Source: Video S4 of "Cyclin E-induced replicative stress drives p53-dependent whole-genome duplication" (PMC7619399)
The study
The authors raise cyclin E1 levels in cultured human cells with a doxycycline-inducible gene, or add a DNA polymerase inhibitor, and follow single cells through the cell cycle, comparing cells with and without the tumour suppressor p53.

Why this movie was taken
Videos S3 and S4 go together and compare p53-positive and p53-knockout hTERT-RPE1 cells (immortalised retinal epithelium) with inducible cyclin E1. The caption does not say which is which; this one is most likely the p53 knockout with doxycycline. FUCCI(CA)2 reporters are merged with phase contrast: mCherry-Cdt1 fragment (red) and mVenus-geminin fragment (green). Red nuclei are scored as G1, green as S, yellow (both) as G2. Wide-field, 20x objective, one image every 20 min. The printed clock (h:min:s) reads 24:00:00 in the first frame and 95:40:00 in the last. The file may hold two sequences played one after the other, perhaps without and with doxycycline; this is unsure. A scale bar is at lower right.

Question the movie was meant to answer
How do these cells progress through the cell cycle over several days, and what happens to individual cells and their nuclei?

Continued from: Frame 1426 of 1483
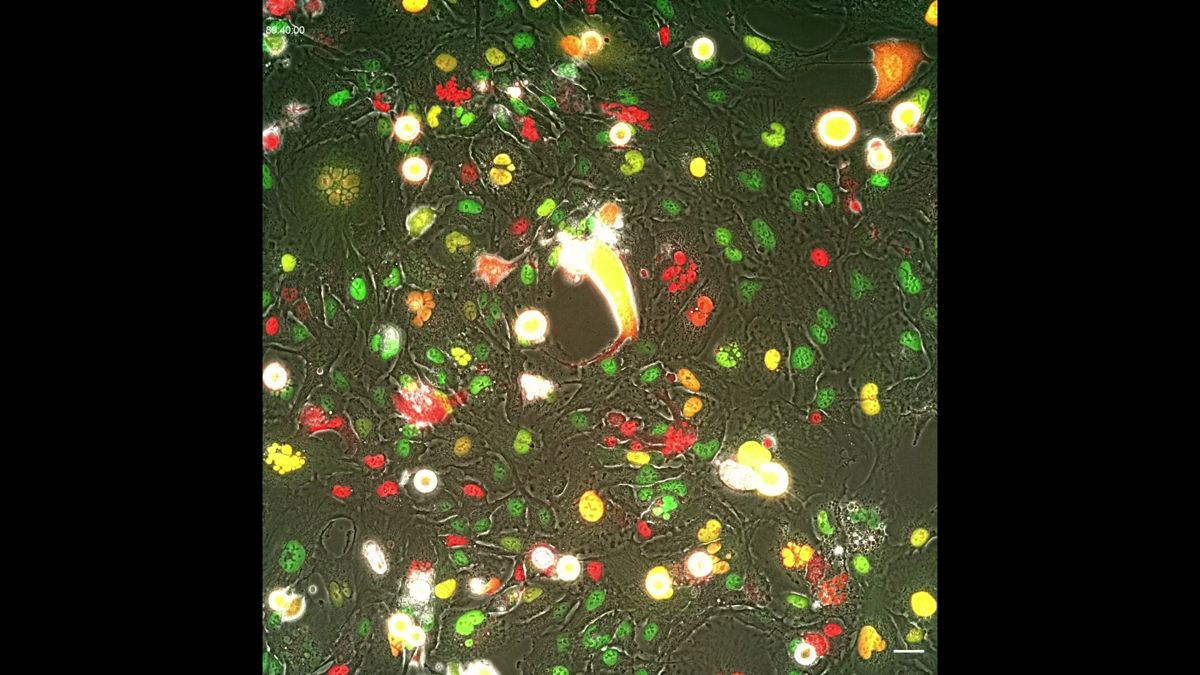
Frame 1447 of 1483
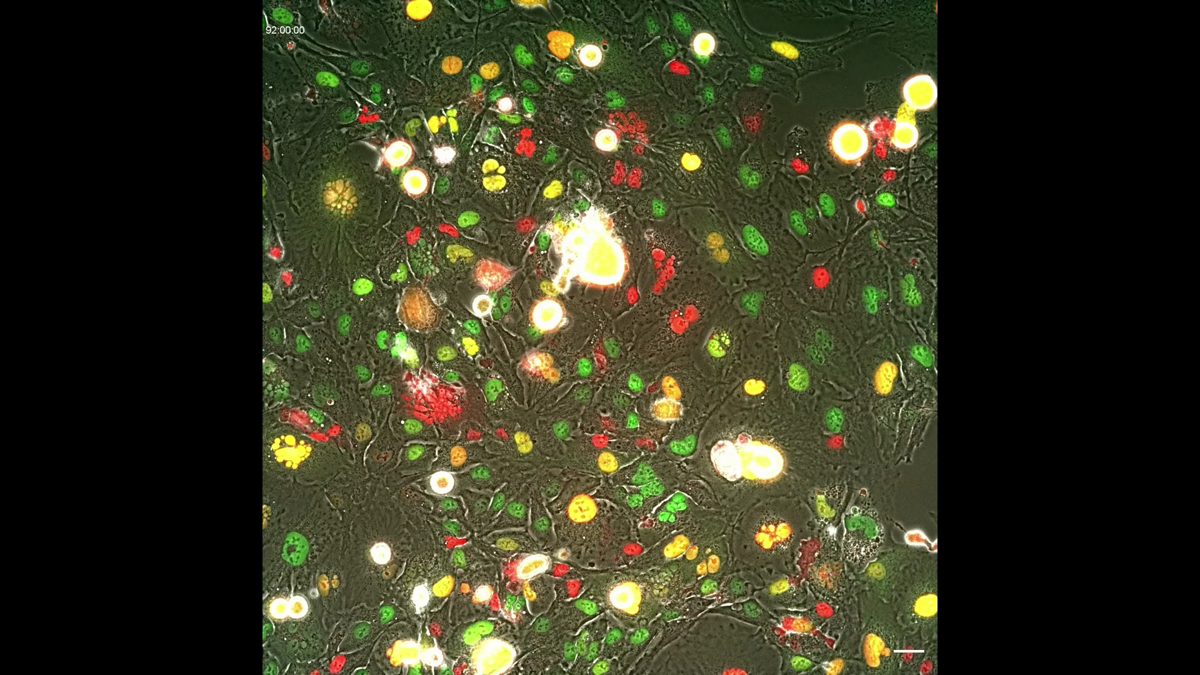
Failed mitoses are feeding back into the cycle, while cells of every size keep entering mitosis. Two fragmented Cdt1-positive clusters, one in the upper left and one below the central cluster, lose most of their Cdt1 by about 91:20 and 92:00. CRL4-Cdt2 is probably destroying it as S phase starts, but geminin is not yet obvious, so loss of nuclear integrity remains possible. The formerly two-lobed cell settles by 91:00 as one very broad Cdt1-only mass: it survived a second mitosis of about 8 h and again did not divide, so its genome has probably multiplied further.

The giant central cell completes its rounding by about 91:00, some 2 h after nuclear-envelope breakdown, and neighbours spread over the substrate it bared. The upper-right multilobed cell needs a similar time. A multilobed cell on the left disperses its reporters by 91:00 but has barely rounded by 92:00.

Small cells remain fast: one above and right of the cluster disperses its reporters at 90:20, is round by 91:00, and has split into Cdt1-positive daughters by 91:20.

Near the bottom, a rounded cell loses geminin and spreads undivided, consistent with slippage; another collapses into granular debris at 90:20, probably lysing.

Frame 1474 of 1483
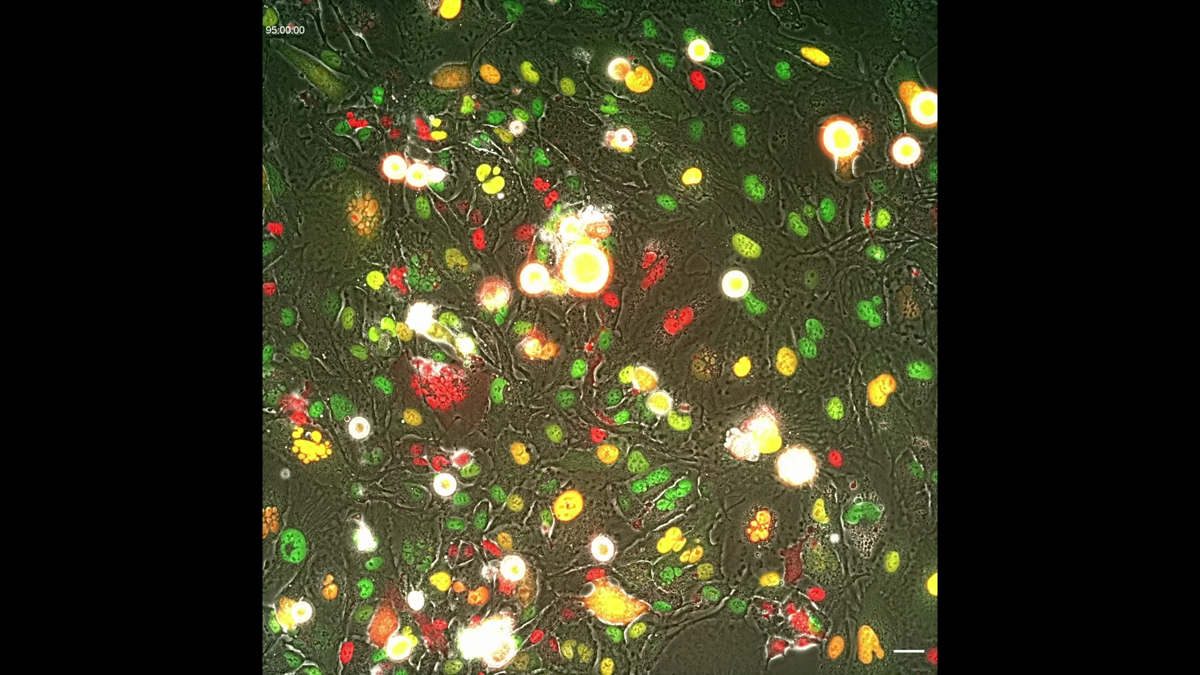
Fragmented nuclei are again entering S phase after failed mitosis, while mitotic timing still tracks cell size. Two Cdt1-positive clusters above the centre fade between 92:00 and 93:40, probably as CRL4-Cdt2 destroys Cdt1 at replicating DNA. A similar many-bodied nucleus left of the central cluster holds geminin throughout, which favours S-phase entry over the nuclear leakage I left open for such clusters.

Small cells remain fast. One left of the central cluster has dispersed reporters at 93:00 and Cdt1-positive daughters by 93:40; one just above the cluster disperses them at 93:40, splits by 94:00 and loses geminin soon after.

Larger cells lag. A two-lobed cell right of centre disperses its reporters at 92:20, is round by 93:00 and stays undivided. The left-hand multilobed cell rounds only near 94:20, over 3 h after dispersal, and the giant central cell remains round, consistent with spindle-checkpoint arrest. Near the bottom, another large cell floods with Cdt1 by 95:00 and is retracting into mitosis. One cell of the rounded pair at lower right turns irregular and blebbed, probably dying.

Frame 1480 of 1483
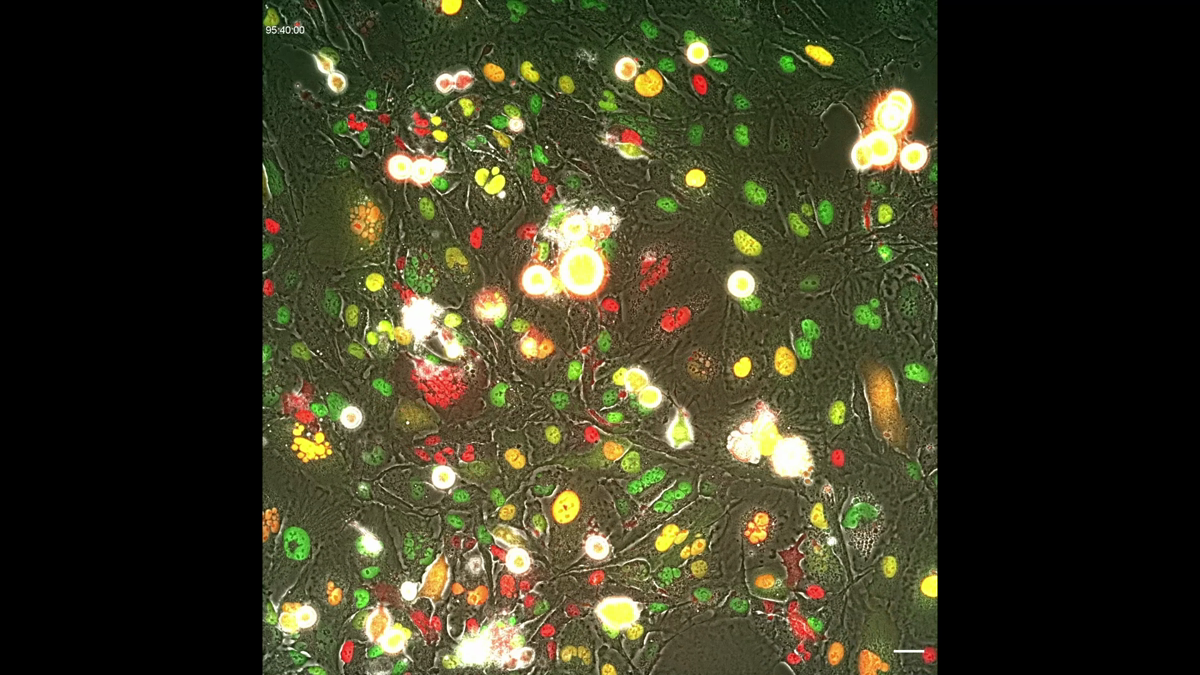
The induced culture ends with cells still committing to mitosis and small ones still finishing it. Two small cells at the upper left, reporters already dispersed at 95:00, contract by 95:20 and are paired by 95:40. One pair is already Cdt1-rich, indicating prompt APC/C activation.

Larger cells are slower. The retracting cell near the bottom is compact by 95:20 but undivided, and a two-lobed G2 cell at the right releases both reporters only by 95:40. The giant central cell remains round more than 6 h after its reporters dispersed, consistent with checkpoint arrest. At the upper right, rounded cells retract into a clump and bare substrate, probably through adhesion loss.

A many-bodied nucleus at the right loses Cdt1 within about 20 min and keeps weak geminin. S-phase entry fits, but other such nuclei needed an hour or more, so leakage is also possible. A lower-right cell floods with Cdt1 at 95:20, but its nucleus stays distinct at 95:40, so rupture and repair is possible. Re-entry is not universal: a white-arrowed cluster is still Cdt1-only about 15 h after exit.

Overall, failed mitosis followed by re-replication is well supported. Bypass has one strong candidate, the flat upper-field cell, which never rounded, lost geminin by about 68 h and now holds both reporters equally.

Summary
Opposing ubiquitin ligases drive the FUCCI cycle: CRL4-Cdt2 destroys the Cdt1 fragment during replication, and APC/C destroys the geminin fragment from mitotic exit through G1. The first culture, labelled p53 knockout without doxycycline, began G1-rich. It cycled in loose synchrony for about 72 h and approached confluence, with occasional prolonged G2, prolonged rounding and lobed nuclei.

In the second culture, p53-knockout cells with doxycycline, S and G2 cells already predominated at 24 h (about 17% Cdt1-only, against 57% in the uninduced culture). Excess cyclin E1–CDK2 probably shortened G1 and caused replication stress. Many cells lingered in G2, then rounded. Some stayed round for 8–16 h, probably under the spindle checkpoint, then died or lost geminin and spread with fragmented nuclei (40:20, 57–58 h, 62:00, 65:40). Several of these re-entered S phase (61–62 h, 66–70 h, again 91–94 h). One two-lobed cell went through the whole loop: failed mitosis (49–57 h), S phase, G2, then a second 8 h mitosis without division (81–89 h). Smaller cells kept dividing to 95:40, often within 1–2 h. Without p53-induced p21, abnormal cells probably re-enter the cycle readily.

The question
The movie answers this largely. Induced p53-knockout cells keep cycling, but with long G2, delayed or failed mitosis, death and probable re-replication of fragmented nuclei (frames 1009–1252). The white-arrowed cell shows that a long G2 delay is reversible: it entered mitosis at about 75 h (frame 1312) and divided abnormally at 80:40 (frames 1351–1369). Failed mitosis, not bypass, is the main visible route to probable extra genomes. One flat upper-field cell does look like bypass: it never rounded, lost geminin by about 68 h and regained it by the end. In other work, mitotic bypass after G2 DNA damage depends on p53 [PMC12316910], which would fit its rarity here. p53-positive cells are in the companion Video S3: there, induced cells are also S-rich at 24 h, so G1 shortening does not need p53 loss, while uninduced cells end mostly in G1 (about 85%, against about half here). Reporter display differs between the videos and DNA content was not measured, so comparison of G2 or ploidy is not safe.

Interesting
1. The bypass candidate's geminin fell over many hours (from about 0.6 of its Cdt1 signal at 54 h to under 0.1 at 70 h), then returned to parity, while Cdt1 stayed high. APC/C-Cdh1 may switch on and off slowly without p53. The change is clear in this one cell, but S phase is not shown; PCNA and an APC/C sensor would test it.

2. Some G2 cells flood their cytoplasm with Cdt1 reporter yet keep or regain distinct nuclei (about 69 h; 86:00–86:20). This could be nuclear-envelope rupture and repair, exposing DNA to damage. Moderately sure; live imaging with an NLS reporter, cGAS or BAF would test it.

3. Large cells take about 2–3 h from reporter dispersal to full rounding (giant central cell, 89–91 h; left-hand cell, 91–94:20), while small cells usually need under an hour. Spread area and adhesion may slow retraction, or CDK1 may rise more slowly. The delay is clear, its cause is a guess; image adhesions and a CDK1 sensor, and confine cell spreading on micropatterns.

4. Many-bodied nuclei mostly switch reporters together. Two cells had a G1 of only about 4–5 h (57–62 h; 65:40–70:20), yet a white-arrowed cluster stayed G1-like for 15 h. Shared cytoplasm may coordinate licensing and S-phase entry, but some bodies may replicate poorly. Fairly sure of the coordination, unsure of replication; PCNA imaging, EdU pulses and DNA quantification per body would tell.

